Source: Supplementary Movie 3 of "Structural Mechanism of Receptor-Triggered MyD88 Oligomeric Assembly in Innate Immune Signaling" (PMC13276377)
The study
The authors use purified proteins, without cells, to examine how the TIR domain of the human immune adaptor MyD88 assembles and how it relates to the TIR domains of receptors such as TLR2. Methods include cryo-EM, turbidity assays and high-speed atomic force microscopy (HS-AFM).

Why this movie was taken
TIR-MyD88 was left to form rings on a mica stage under buffer. The TIR domain of TLR2 fused to GST (a tag that pairs up as a dimer) was added during scanning, to a final 5 µM. It is not stated whether the moment of addition is in this file. There is no fluorescence: a fine tip taps the surface at room temperature, and in such images brighter normally means taller. Single panel, 200 × 200 nm, 120 × 120 pixels, 500 ms per image; axes in nm, scale bar 50 nm. The printed clock runs from 0 to about 190 s. Horizontal streaks can be scanning noise, the field may drift or be shifted, and the tip itself can disturb the sample.

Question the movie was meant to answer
What, if anything, happens at the TIR-MyD88 rings when GST-TIR-TLR2 is present?

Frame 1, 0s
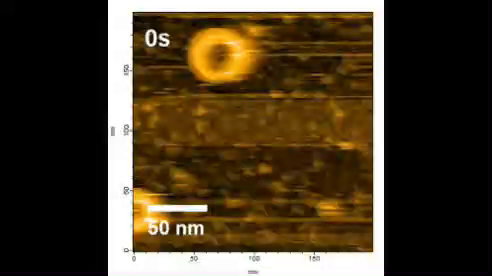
The system is a purified signalling module. In cells, ligand pairs TLR2 with TLR1 or TLR6, bringing their cytosolic TIR domains together. These recruit MyD88 through its own TIR domain, usually helped by the adaptor MAL, and MyD88's death domains then gather IRAK kinases into the Myddosome. Individual TIR contacts are weak, so signalling relies on many domains assembling cooperatively. In other work, MAL TIR domains or TLR2 TIR domains alone each nucleate ordered MyD88 TIR assemblies (PMC11394124).

Here only TIR-MyD88 remains, without death domain, membrane or MAL, and it has already closed into a ring about 43 nm across at half its height, with a low centre. A ring this size must contain many TIR domains. Its wall looks broader and less even on one side, perhaps from attached protein or tip dragging. A second tall assembly, cut off by the field edge, is probably another ring. The low particles scattered over the mica could be unassembled TIR-MyD88, small oligomers or, if already added, GST-TIR-TLR2; height alone cannot identify them.

GST pairing presents two receptor TIRs together, loosely mimicking an activated receptor. The test is whether these bind the ring, seed new growth from it, remodel or dismantle it, or leave it unchanged. This frame gives the starting state: an intact ring with no outgrowth yet evident.

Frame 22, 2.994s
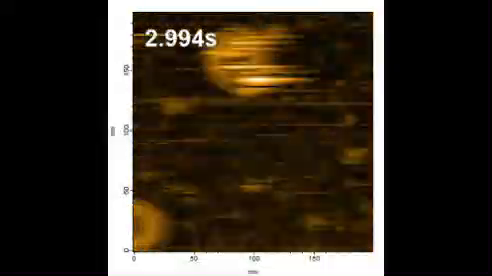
For about the first two seconds the TIR-MyD88 ring holds together: its wall and low centre persist through repeated scans, so the TIR contacts withstand ordinary tapping. The partner at the field edge shows a curved rim around a lower interior, supporting the earlier guess that it is a second ring.

From about 2.5 s the first ring's wall becomes ragged and its centre hard to resolve. By now it appears smeared and shifted by roughly 10 nm. The mica texture and the second assembly shift the same way by about as much, so the whole field is moving under the tip, and the ring is not being pushed or deformed on its own. The second assembly loses its sharp rim, and the surrounding particles fade at the same time.

A change this abrupt across the whole field points to disturbed tip contact, possibly from protein injection or material stuck to the tip, rather than TLR2-driven remodelling. Disassembly cannot be called, and no outgrowth is evident; cleaner scans must show whether the ring survived.

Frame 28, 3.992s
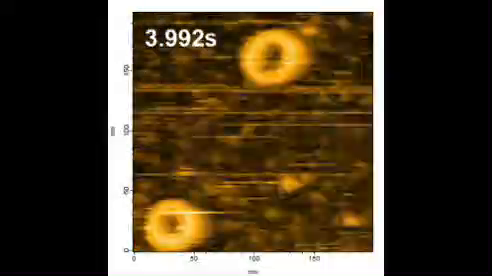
Both TIR-MyD88 rings survive the disturbance. Clean scans return within a second, and each ring again has a continuous wall around a low centre. The second assembly, now almost wholly in view, is confirmed as a closed ring, slightly smaller than the first. Recovery this fast argues against disassembly and reassembly: the cooperative TIR contacts probably held throughout while the tip tracked poorly.

The rings, the mica texture and the clearest small particles move the same way by roughly 30 nm, so the field is still shifting and neither ring has been pushed across the surface. The walls and mica texture brighten together, pointing to a changed height scale rather than protein adding to the rings.

A small particle lies just outside the first ring and shifts with it, but it could simply be adsorbed nearby. A faint shoulder on both walls along the scan direction probably reflects tip tracking. Neither shows TLR2 binding, and no outgrowth has begun.

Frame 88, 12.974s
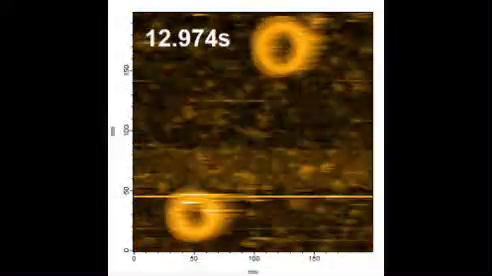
Both TIR-MyD88 rings stay closed and keep their width over these nine seconds, with a continuous wall around a low centre and no arc gained or lost. The second ring is now wholly in view. Both drift the same way, quickly at first and then slowly. Bright lines repeatedly cross the second ring, yet its wall is whole in later scans, so the tip briefly lost tracking without breaking the TIR contacts.

The small mica particles are less stable. One near the second ring persists to about 8.5 s, then fades into the background, as expected of weakly adsorbed protein that detaches or moves, or is swept off by the tip. The particle beside the first ring stays with it for most of the interval, but is now hard to separate from the ragged trailing edge. It has not grown, so it is at most a candidate contact.

If GST-TIR-TLR2 is already present, it has neither dismantled the rings nor seeded visible outgrowth; if not, this is the baseline.

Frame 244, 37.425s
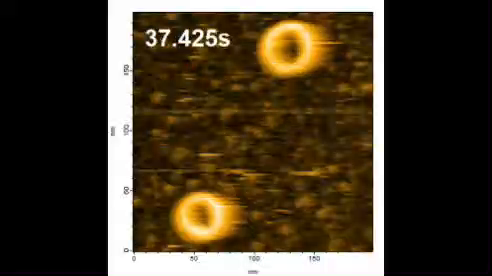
The second TIR-MyD88 ring has probably had a first, very brief encounter with tall protein. In a single scan at about 20.0 s a mass about twice as tall as the wall sits on one arc and tapers along the scan direction; half a second later only a streak remains there and the wall beneath is whole. One scan before, a tall streak had crossed the first ring's edge. A loosely docked GST-TIR-TLR2 clump would fit, but so would protein dropped or dragged by the tip.

The surrounding protein also changes. A smeared object appears on the mica from about 20.5 s, and a compact particle then sits near that spot and drifts with the rings toward the field edge, where it is still seen near 36 s. Another rests between the rings from about 28 to 32 s. They could be arriving GST-TIR-TLR2 or displaced TIR-MyD88. A small particle beside the second ring at about 33 s is not evident at the end, so no lasting docking or outgrowth is shown.

From about 21–25 s both walls intermittently show a bright inner crest above a dimmer outer skirt, clearest now. Added TIR domains could raise a crest, but it weakens near 33 s and affects both rings together, so altered tip contact or height scaling is likelier. Both rings stay closed and about the same size.

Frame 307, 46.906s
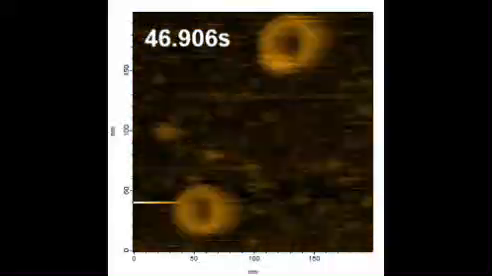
One TIR-MyD88 ring has probably captured protein on its wall, the first persistent ring-specific change. By about 39 s a tall spot sits on one arc, and the outer edge bulges there. The spot stays at the same place on the ring through about 45 s. The other ring gains nothing comparable, which argues against a general tip effect. In the current frame a weaker rise and the bulge remain; the whole field dims, probably because a tall streak stretches the height scale, so loss of protein cannot be inferred.

The spot could be one or more GST-TIR-TLR2 dimers held by TIR–TIR contacts, since paired domains could bind more tightly than single ones. Displaced TIR-MyD88 or a locally lifted wall segment would look similar. Both rings stay closed, with no extended outgrowth. A separate particle settles on bare mica by about 44 s, so nonspecific adsorption also occurs. The bright inner crest fades on both rings, supporting an imaging origin.

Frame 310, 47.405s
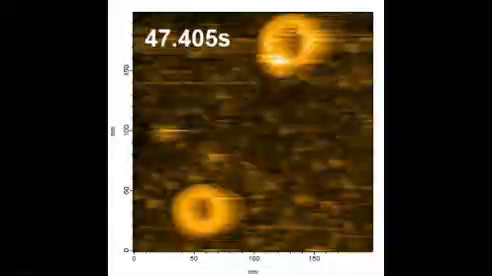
The protein on one TIR-MyD88 ring has stayed bound through the dim scan. Half a second later the walls, the mica texture and the settled particle all regain contrast together, and the tall spot is again the highest point on the same arc, with the bulge still beside it. This supports the earlier reading that the dimming was a height-scale effect and not loss of protein.

The spot lies over the wall, toward its inner side, while the lower bulge extends outside it. The added material therefore probably both sits on the wall and spreads past its outer edge, as one or more bound GST-TIR-TLR2 dimers might, although a lifted or displaced piece of TIR-MyD88 would fit too. Streaks crossing this ring's wall and centre may mean the tip is nudging loosely held protein, so its blurred inner edge is not evidence of filling. The other ring is unchanged, both remain closed, and no extended outgrowth has formed.

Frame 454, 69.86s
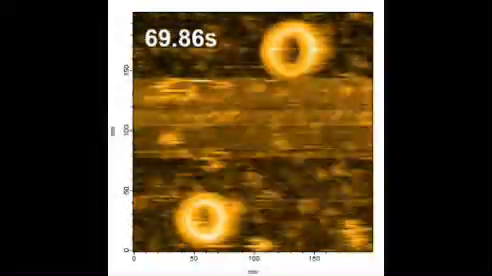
The ring's captured protein has come off, so the binding was reversible. The tall spot and outer bulge stay on the same arc until about 58.4 s and are gone in the next scan, half a second later, after a visible stay of roughly 20 s. What the earlier note called a persistent change was therefore temporary. The release is a single step, as expected if the protein left as one unit.

The wall beneath is smooth and closed, without a missing segment. This favours extra protein sitting on the ring over a displaced piece of it, although a lifted segment could have settled back. A GST-TIR-TLR2 dimer held by a few weak TIR–TIR contacts might leave this way, but tip-assisted removal is equally possible.

More protein settles on the mica: a particle between the rings is clear at about 58–60 s, then weakens, while others collect away from the rings. A small bump beside the other ring now is only a candidate contact. The inner crests return on both rings together, alongside a scan-wide bright band, so they are probably imaging effects. Neither ring has grown or opened.

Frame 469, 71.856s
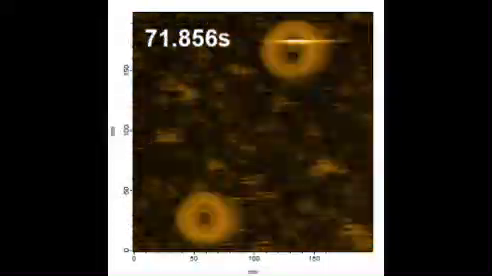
Both TIR-MyD88 rings remain closed and unchanged in size over these two seconds, so the release of the earlier bound protein left no visible delayed damage. The bump beside the other ring fails as a stable contact: it is replaced by streaks at 70.4 s, is not evident at 70.9 s, returns weakly at 71.4 s and cannot be made out now. A loosely held protein, perhaps GST-TIR-TLR2, could be hopping on and off that flank or being nudged by the tip, but scan noise would look similar.

The ring that released its protein is now crossed by a tall streak. It is confined to a line or two and runs past the wall, so it may be a brief encounter with mobile protein or lost tracking, but not rebinding. The streak probably stretches the height scale, so the dimmer walls and narrower centres do not show loss or filling.

Several mica particles hold their places, and another becomes clearer on bare mica, away from both rings.

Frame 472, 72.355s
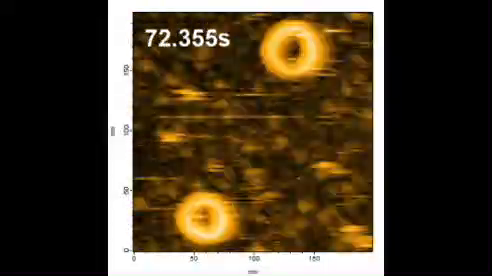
Neither TIR-MyD88 ring changed its structure in this half second. The tall streak over the ring that had released its protein is gone, and the wall beneath it is whole, so whatever the tip met there did not stay bound. With the streak absent, the walls, inner crests and mica particles all regain contrast together and both centres look wider again. This supports the earlier reading that the dimming and narrowing came from the height scale.

The other ring now has a faint, line-like rise inside its low centre. A mobile protein, possibly GST-TIR-TLR2, could have been touched there, but similar lines cross bare mica in the same scan, so noise is as likely and this is not filling. Short streaks on the trailing flanks of both rings likewise show no stable docking.

The clearest mica particles keep their places, so their apparent brightening need not mean that more protein has settled.

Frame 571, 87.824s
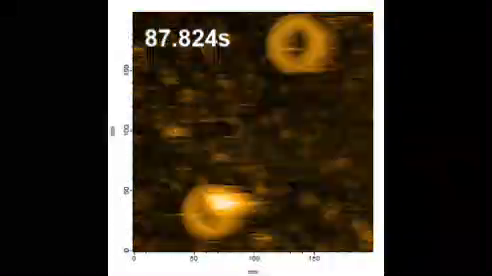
A tall mass now sits on one TIR-MyD88 ring, the strongest candidate for capture since the earlier protein came off. It was absent at 87.3 s, so it arrived within half a second. It rises to at least twice the wall's height, covers one arc and part of the low centre, and tapers past the outer edge along the scan direction. That tail may partly be tip dragging, so its length is not evidence of outgrowth. The single-scan mass at about 20 s sat on the same arc of this ring and looked much the same.

Short streaks crossed the same ring at about 83 and 85 s. They may have been brief encounters before capture, or lost tracking. Several GST-TIR-TLR2 dimers, or a clump of them, could be docked through TIR–TIR contacts, but displaced TIR-MyD88 or a lifted wall segment also fits.

The other ring stays closed with nothing comparable. It dims along with the mica, as expected if the tall mass stretches the height scale. The occupied ring keeps its outline, but its wall beneath the mass is hidden. Later scans must show whether the mass stays.

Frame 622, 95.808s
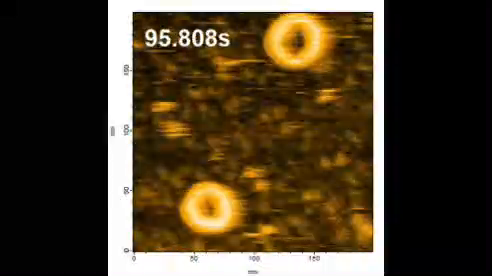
The tall mass has left its TIR-MyD88 ring, so it was a brief encounter and not lasting capture. It is gone in the very next scan, at 88.3 s, where only a thin tall line crosses the ring elsewhere, giving a visible stay of about half a second, far shorter than the earlier 20 s event. The exposed wall is continuous around a low centre, which argues against a lost wall segment. A weakly docked GST-TIR-TLR2 clump could have dissociated, but the tip may equally have dropped or dragged off loose protein.

The same ring then meets tall material again. At 90.8 s a drawn-out mass lies on another arc and reaches well past the flank, it is smaller at 91.3 s, and by 91.8 s the wall is bare and whole. Contacts of this kind are now recurring without lasting. Both rings stay closed and similar in size, and both crests brighten together, again suggesting height scaling.

Protein on the mica is more active: material gathers just outside the contacted ring at about 92–93 s, and two particles lie near there now, separate from its wall. Others appear far from either ring by 94–96 s. Nonspecific adsorption therefore continues, while neither ring shows stable binding, outgrowth or dismantling.

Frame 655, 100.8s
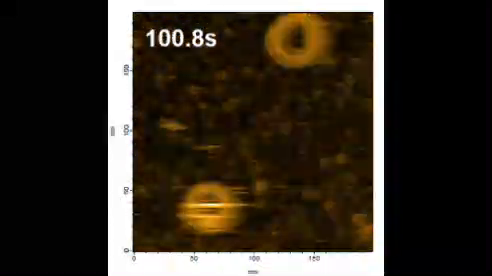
One TIR-MyD88 ring, the one lying wholly within the field, keeps meeting mobile protein, but nothing visibly stays bound. Streaks cross its wall and centre at about 98.8 s. By 99.8 s a tapered projection extends from its flank along the scan direction, and a second later the projection is not evident while tall streaks cut across the ring. GST-TIR-TLR2 may be touching the wall through weak TIR–TIR contacts and leaving within about a second or two, although tip dragging of loose protein would also taper this way. It is therefore not outgrowth.

The streaks hide part of that ring's centre, so neither filling nor wall damage can be judged there. The other ring remains closed around a clear centre. It dims together with the mica, again fitting a stretched height scale.

The particles near the contacted ring fade by about 97 s without visibly joining its wall, weakening the idea that they were docking. One distant particle persists throughout, so some adsorbed protein holds to mica longer than these contacts last.

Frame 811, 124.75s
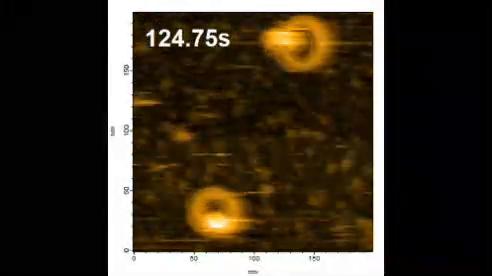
Both TIR-MyD88 rings now carry protein, so capture is not peculiar to one of them. First come more brief contacts. Tall streaks cross both rings at about 101–103.5 s, and from 104.8 to 107.3 s the contacted ring bears a tall mass with a long drag tail. It clears by 107.8 s, exposing a whole wall and open centre.

The other ring, bare again from 104 to 107 s, gains a streaky tall mass at about 108 s that soon becomes compact on one arc. Apart from 117.8 s, when only streaks cross the centre, tall material is on the ring in every half-second scan to 124.8 s, a stay or rapid succession of about 16 s.

Between about 117.5 and 120.8 s that mass shifts roughly a quarter turn, passing through scans with tall lines at both places. It leaves intact wall behind, so it probably lay on the wall and was not a torn segment. A GST-TIR-TLR2 clump could slide or rebind at neighbouring sites, but the move begins as the whole field shifts by about 10 nm, so tip pushing is a serious rival. The mass now overhangs the flank opposite the usual drag tails, so this overhang is probably real attached protein, though not yet sustained outgrowth.

The contacted ring gains its own tall spot from about 123.8 s, too recent to call stable. Neither ring has opened.

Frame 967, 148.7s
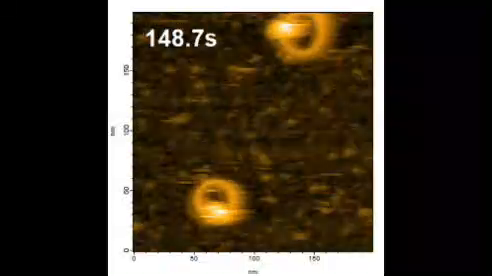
Both TIR-MyD88 rings now hold their captured protein much more steadily. On the ring wholly in the field, the spot that was too recent to judge stays on the same arc for about 25 s, outlasting the earlier 20 s event. On the ring drifting out of view, the mass keeps its new site and still overhangs the same flank. Because the masses occupy different arcs, a doubled tip is an unlikely cause. Exchange faster than the half-second scans cannot be excluded at either site.

GST-TIR-TLR2 dimers, or clumps of them, may be held through several TIR–TIR contacts at once, perhaps where the wall exposes free interfaces. Displaced TIR-MyD88 would also fit. The first ring's mass changes from compact to tapered without steadily lengthening, so it is probably loosely held protein dragged by the tip, not growth.

The visible walls remain continuous and the centres open: binding without evident dismantling or seeded assembly. One particle has stayed at the same place on bare mica since about 44 s. It dims from about 145 s but is still there, having outlasted every stay on a ring so far, so lasting attachment alone does not prove specificity.

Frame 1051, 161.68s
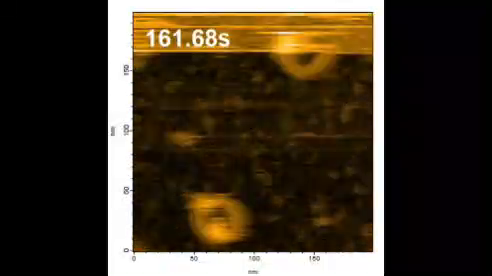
The TIR-MyD88 ring wholly in the field probably captures a second protein. Its first mass still sits on the same arc, now about 38 s after it was first seen, and between 156.2 and 156.7 s a second mass appears on a different arc, overhanging the flank. It is still there about 5 s later, leaving the first in place, so this looks like an added GST-TIR-TLR2 dimer or clump and not sliding of the first. Its tapered tip now may be drag, not outgrowth.

The other ring keeps its mass, but may have opened. It was closed at 152.2 s. Over the next two seconds the arc farthest from its partner thins and breaks, and from about 154.5 s to 161 s it is missing, leaving a U with mica beyond it. Lost or flattened TIR-MyD88 would fit, whether from tip force or weakening by bound TLR2. The thinning begins as the whole field shifts by about 10 nm, which makes disturbed tip contact a strong rival, although larger shifts earlier left both rings closed. The arms also end along a scan line, so poor tracking there remains possible, and streaks hide that arc now. Dismantling is thus newly plausible but unproven.

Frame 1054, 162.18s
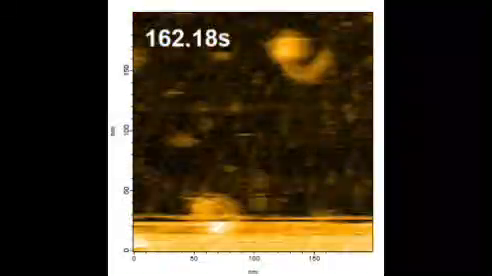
The opened TIR-MyD88 ring has probably lost more wall, which makes the opening more credible. With the streaks gone from this ring, its tall mass still sits on one arc and the remaining wall curves round from it, but the far arm, which half a second to a second earlier reached as far as the mass, now ends well short of it. The gap beside the mass is at about mica height. The two ends no longer stop along one scan line, which weakens poor tracking as the explanation. TIR-MyD88 may have been lost there, perhaps as bound GST-TIR-TLR2 competes for or strains neighbouring TIR contacts. The arm shortened, however, across the same scans in which a large height offset swept the field, so a jolt from the tip is at least as likely. The gap also shares scan lines with the tall mass, so a tip undershoot beside it could still hide some wall.

The other ring keeps its first mass, still the highest point on the same arc even within a field-wide bright band that is a height offset, not added protein. Its second mass is less distinct, and the band hides much of the wall and centre, so neither release nor damage can be judged.

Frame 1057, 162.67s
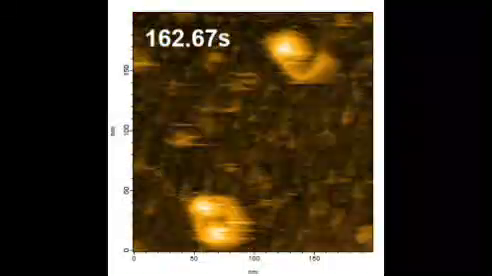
The TIR-MyD88 ring wholly in the field has kept both of its captured masses. With the height offset gone, two separate tall spots sit on different arcs, joined by a closed wall around a small low centre. The band therefore caused the second mass's faintness, so there is no sign of release or lasting damage. This strengthens the case that one ring can hold at least two GST-TIR-TLR2 dimers or clumps at separate sites, although displaced TIR-MyD88 remains possible. Streaks trailing from the ring suggest tip drag on loose protein, not outgrowth.

The other ring still carries its mass and still lacks wall beside it. Its partner now offers a useful comparison: wall beside a tall mass on a similar arc remains visible there. This weakens tip undershoot as the cause and makes real loss or flattening of TIR-MyD88 more likely. Because only one ring has opened while both bear protein, binding alone does not promptly dismantle a ring; tip force could still contribute.

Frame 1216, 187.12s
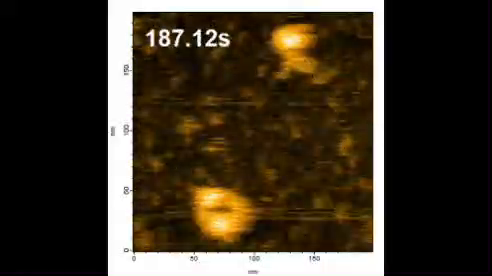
The opened TIR-MyD88 ring is now coming apart, so the earlier gap was probably a real break and not poor tracking. It keeps its hooked shape until 172.2 s, loses the far arm within half a second, and then holds as a tall mass with a short arc until about 186 s. Now that arc is lower and ragged, with small patches beside it; the one beyond its free end has been there since about 181 s and may be a released piece. Loss in steps, with pauses, fits a closed ring whose TIR domains brace one another: once it is broken, exposed ends have fewer contacts and come off more easily. In the study's separate movie of TIR-MyD88 rings, described without TLR2, a ring also opens, reseals, and then loses arcs in steps over many minutes, so stepwise loss does not require the receptor domain.

The tall mass survives while the wall beyond it disappears. Bound GST-TIR-TLR2 may have strained or competed for neighbouring TIR contacts, but tip force on a weakened ring would look similar.

The other ring remains closed, with high spots on the same two arcs, now about 63 s and 30 s after each was first seen. Carrying added protein is therefore not enough to dismantle a ring on this timescale, and neither ring has seeded outgrowth.

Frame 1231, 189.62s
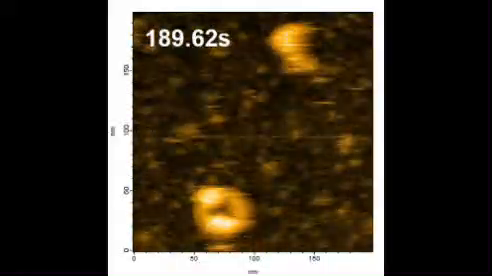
The opened TIR-MyD88 ring has paused in its breakdown: over these 2.5 seconds the remaining short arc stays joined to the tall mass. The arc regains height and a smoother outline, so its lower, ragged look in the last note was at least partly poor tracking rather than further loss. The patch beyond its free end is thinner but still in place, as expected of a piece adsorbed on the mica, while the fainter one beside the arc is no longer distinct and may have detached or been swept off by the tip. The tall mass is less peaked in this scan while the other ring's spots stay bright. It may have lost some protein, but one scan cannot show that.

The other ring is still closed around a low centre, with high spots on the same two arcs, now about 66 and 33 s after first being seen. GST-TIR-TLR2 probably accounts for them, though this movie cannot identify it. Overall, the rings show repeated, increasingly long-lived capture, one partial breakdown that the tip may have helped, and no seeded outgrowth.

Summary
TIR-MyD88 domains hold one another through many weak contacts, and here they form two closed rings about 43 and 39 nm across at half height. GST pairs TLR2 TIR domains, loosely mimicking an activated receptor. Both rings kept their size and low centres through early tip disturbances. From 38.4 to 58.4 s the first ring carried a tall spot, which left an intact wall. The second met tall masses briefly: single scans at 20.0 and 87.8 s, about 1 s at 90.8 s, and about 2.5 s at 104.8–107.3 s. Longer attachment followed. The first ring bore a mass from about 108 s to the end, which moved a quarter turn at about 117.5–120.8 s, possibly interrupted there. The second kept a spot from 123.8 s and gained another at 156.7 s; both remained at 189.6 s. The first ring opened at about 152.7–154.5 s and lost more wall at about 161.7 and 172.4 s, leaving a tall mass and short arc. The added protein is probably GST-TIR-TLR2, but height cannot identify it.

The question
The movie answers partly. Tall protein repeatedly attaches to TIR-MyD88 rings, first reversibly (46.9 and 87.8 s), then for tens of seconds on both rings (148.7 s onward), consistent with TLR2 TIR domains docking on the assembly. One ring breaks open and partly falls apart, while its partner carries two spots and stays closed (189.6 s). Binding is therefore compatible with an intact ring. Whether it promotes breakage is unresolved: the first two losses coincided with a field shift and a height jolt, and in the study's separate movie of rings, described without TLR2, a ring also opens and loses arcs in steps. No outgrowth is seeded, although TLR2 TIR nucleates MyD88 TIR assembly in bulk over tens of minutes, with ample free MyD88 TIR (PMC11394124). The addition time is unknown, there is no label or GST-only control, and only two rings are seen. One particle also stays on bare mica from about 44 s to the end, so long residence alone is not specific.

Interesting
Attachment lasts longer late in the movie: stays of half a second to about 20 s before 108 s, then more than 60 s. Rising protein concentration or multivalent docking could explain this. Confidence is low, given few events. Dwell times at several concentrations, with GST alone, monomeric TIR-TLR2 and the TLR2 P681H mutant, reported unable to recruit MyD88 (PMC3634009), would test it.

Protein sits on discrete arcs, and one mass shifted along its ring leaving wall behind. Rings may have preferred sites, such as seams or exposed interfaces, between which bound protein can move. Confidence is moderate for localised attachment, low for sliding, because the move began during a field shift. Mapping many events, with labelled TLR2 or cryo-EM of decorated rings, would test this.

The opened ring shrank in steps while the closed one persisted. Closure may protect TIR-MyD88 by leaving no free ends. It lost most of its wall in about 20 s, whereas the ring in the separate movie took many minutes; bound TLR2 or different tip force could explain the difference. Confidence is high that wall was lost, low for the mechanism. Cutting rings with the tip, with and without TLR2 and at varied tapping force, would separate these causes.

